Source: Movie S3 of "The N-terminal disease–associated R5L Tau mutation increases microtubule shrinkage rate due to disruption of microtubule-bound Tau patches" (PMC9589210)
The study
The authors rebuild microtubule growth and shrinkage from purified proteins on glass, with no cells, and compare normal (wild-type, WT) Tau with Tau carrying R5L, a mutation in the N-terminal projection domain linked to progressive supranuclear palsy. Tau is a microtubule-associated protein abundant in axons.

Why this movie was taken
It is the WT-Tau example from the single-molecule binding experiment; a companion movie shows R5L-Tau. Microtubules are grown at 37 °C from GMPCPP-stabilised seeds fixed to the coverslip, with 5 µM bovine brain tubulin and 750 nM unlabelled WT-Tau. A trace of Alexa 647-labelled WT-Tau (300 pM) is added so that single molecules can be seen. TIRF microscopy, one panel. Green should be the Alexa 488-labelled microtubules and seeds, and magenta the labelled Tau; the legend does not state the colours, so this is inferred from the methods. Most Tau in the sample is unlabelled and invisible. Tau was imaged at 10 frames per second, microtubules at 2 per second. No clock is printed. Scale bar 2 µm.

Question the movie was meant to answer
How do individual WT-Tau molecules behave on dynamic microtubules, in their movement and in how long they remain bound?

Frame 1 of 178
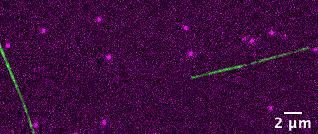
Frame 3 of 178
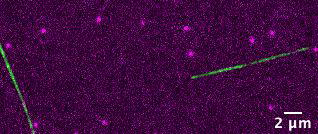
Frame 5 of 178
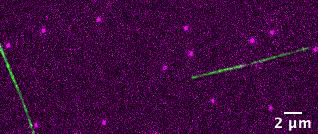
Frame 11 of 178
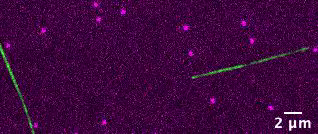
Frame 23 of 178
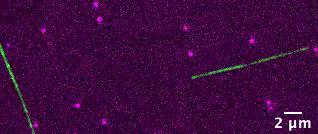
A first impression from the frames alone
Labelled-Tau occupancy implies a sparsely decorated lattice despite 750 nM Tau. Frames and notes: about two dozen on-axis contacts of one to three frames each over 178 frames, so roughly 0.2 labelled Tau is bound at any moment on about 23 µm of visible lattice. Background: about 1 Tau in 2,500 is labelled. Established: a 13-protofilament lattice has about 1,600 dimers per µm. Inference: if labelled and unlabelled Tau behave alike and exchange freely, this is only several hundred Tau on about 37,000 dimers, around one per 60 to 70. That weakens the notes' idea that crowding shortens visits. Much of the Tau might instead be held by the 5 µM soluble tubulin, so some visitors could be Tau carrying tubulin. Alternatives are a partly inactive labelled pool, missed sub-frame contacts, or a slowly exchanging unlabelled layer.

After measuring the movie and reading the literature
Few glowing Tau imply sparsely coated microtubules
In one movie with normal Tau and one with mutant Tau, glowing Tau was rarely on the microtubules, which scales up to about one Tau per 40 to 70 tubulin units if the glowing Tau behaves like the invisible rest, an assumption that was not tested.

The step from glowing Tau to all Tau depends on the label behaving like the unlabelled protein. That was not tested here or in the paper's text, nor was the lattice examined without soluble tubulin. What follows is conditional on that.

Tau is often pictured as coating microtubules. Here 750 nM Tau is present, but only about 1 molecule in 2,500 glows. The first reader saw how rarely a glowing Tau sits on a microtubule and inferred a mostly bare lattice.

The count holds. On two wild-type microtubules (24.4 um, 178 frames) there are 48 on-axis detections, about 3 expected by chance: 0.25 labelled Tau per frame, or 0.3-0.4 with wider bands. Scaled up, this is one Tau per about 40-60 dimers. Detection is not the limit: simulated molecules bound for 50 ms or more were almost always found; only visits under about 30 ms would be lost. One R5L microtubule gives 63 detections in 179 frames, one per about 68 dimers. A threshold-free brightness measure was too noisy to confirm either number, and was slightly negative for R5L. Two spots of 26 and 29 frames, missed by the reader, lie beside the filaments.

Fig. 5A offers a partial check at another labelling ratio, 100 of 750 nM. The unsaturated lattice looks three to five times brighter than an isolated dot (by eye). One Tau per four dimers predicts over twenty times; one per 20-35 fits. This agrees with sparse, but is two to three times denser than the trace count. The image is scaled and partly saturated, and uses the same kind of label.

A dense layer that does not exchange is disfavoured: tracer was in the solution while microtubules grew, so about four lasting spots would be expected at one per four dimers, and none is seen on axis at the start. A thinner layer, or one already bleached, is not excluded.

Why sparse is not shown. Fig. 2A suggests that 5 uM tubulin could hold most of the Tau, and a published microtubule Kd near 1 uM makes partial coverage ordinary. Against this, a review notes tighter binding to microtubules than to soluble tubulin. Whether visitors carry tubulin cannot be seen. Sparse coverage weakens global crowding, not crowding in patches. Visits here look shorter than the paper's 0.6-0.7 s medians; I did not find its minimum-duration rule or see the dwell histograms (S6).

The paper gives only relative occupancy (Fig. 4B). The estimate is useful but ordinary, rests on one wild-type movie, and needs a labelling calibration.

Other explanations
1. Labelled Tau under-represents total Tau (weaker binding, dark fraction, or loss of a picomolar stock to surfaces). Not excluded by any test here. The Fig. 5A comparison disfavours a loss much above 3-fold in the picomolar stock, but cannot reveal weaker binding of labelled Tau. Probability 0.3.
2. Slowly exchanging unlabelled layer. Methods describe one final solution, with tracer, incubated 10 min while microtubules grew. A layer at one per 4 dimers predicts about 4 labelled spots, one per 10 only 1.6; no lasting on-axis spot is there at the start. So a dense layer is disfavoured (chance about 0.02), a thinner one is not. Bleaching before frame 1 is possible, though at least four glass spots last 120-178 frames. Probability 0.08.
3. Missed sub-frame contacts: needs dwells under about 30 ms, against 0.6-0.7 s medians in the paper. Probability 0.05.
4. Visitors are Tau carrying tubulin: untested, not visible at this tubulin labelling.
5. Crowding shortens visits: sparse mean coverage argues against global crowding; patches (Fig. 5) leave local crowding open.
6. Overlay or codec masking Tau on the lattice: on-axis spots reach 25-30 sigma and lattice noise is 1.5-fold higher. Loss before compression cannot be tested. Unlikely.

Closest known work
Nearest opened: PMC4159876 (passages): Tau-microtubule Kd 1.0 +/- 0.5 uM with n set to 1, on Flutax-stabilised microtubules in bulk. Same: weak binding, so partial coverage at 750 nM is expected. Different: stabilised lattice, no counting of single Tau.
PMC6713733 (passages): model of Tau coverage against concentration on stabilised microtubules; no trace counting.
PMC13224075 (passages): review; Tau-tubulin complexes expected, but Tau binds microtubules more tightly than soluble tubulin (which weakens the sequestration account), and co-assembled Tau splits into fast and nearly irreversible pools (weakens free exchange).
PMC13128492 (passages): high-turnover single Tau versus slow envelopes at low nM Tau on Taxol lattices, where cooperative binding is strong; a case against assuming sparse coverage in general.
PMC9589210: source, read.
Left as new: only an approximate Tau-per-dimer figure for this assay. Ref. 32 (the group's earlier R5L paper) and kiss-and-hop papers did not come up in the search and were not read.

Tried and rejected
Threshold-free lattice flux: 0.12-0.16 (S3) and slightly negative (S4), intervals include zero. Clock from repeated microtubule frames: no five-frame steps in green, so real time is unconfirmed. WT:R5L ratio as calibration: 0.0104 versus 0.0095 per um cannot separate 1.0 from 0.68. Steadiness: on-axis counts by thirds are 10/20/18 (S3) and 31/14/18 (S4), so uneven. Glass spots as a gauge of labelled concentration: they halve in S3 (14.5 to 7.2 per frame) and fall four-fold in S4 (7.8 to 1.8), so not usable. First script failed on an import.

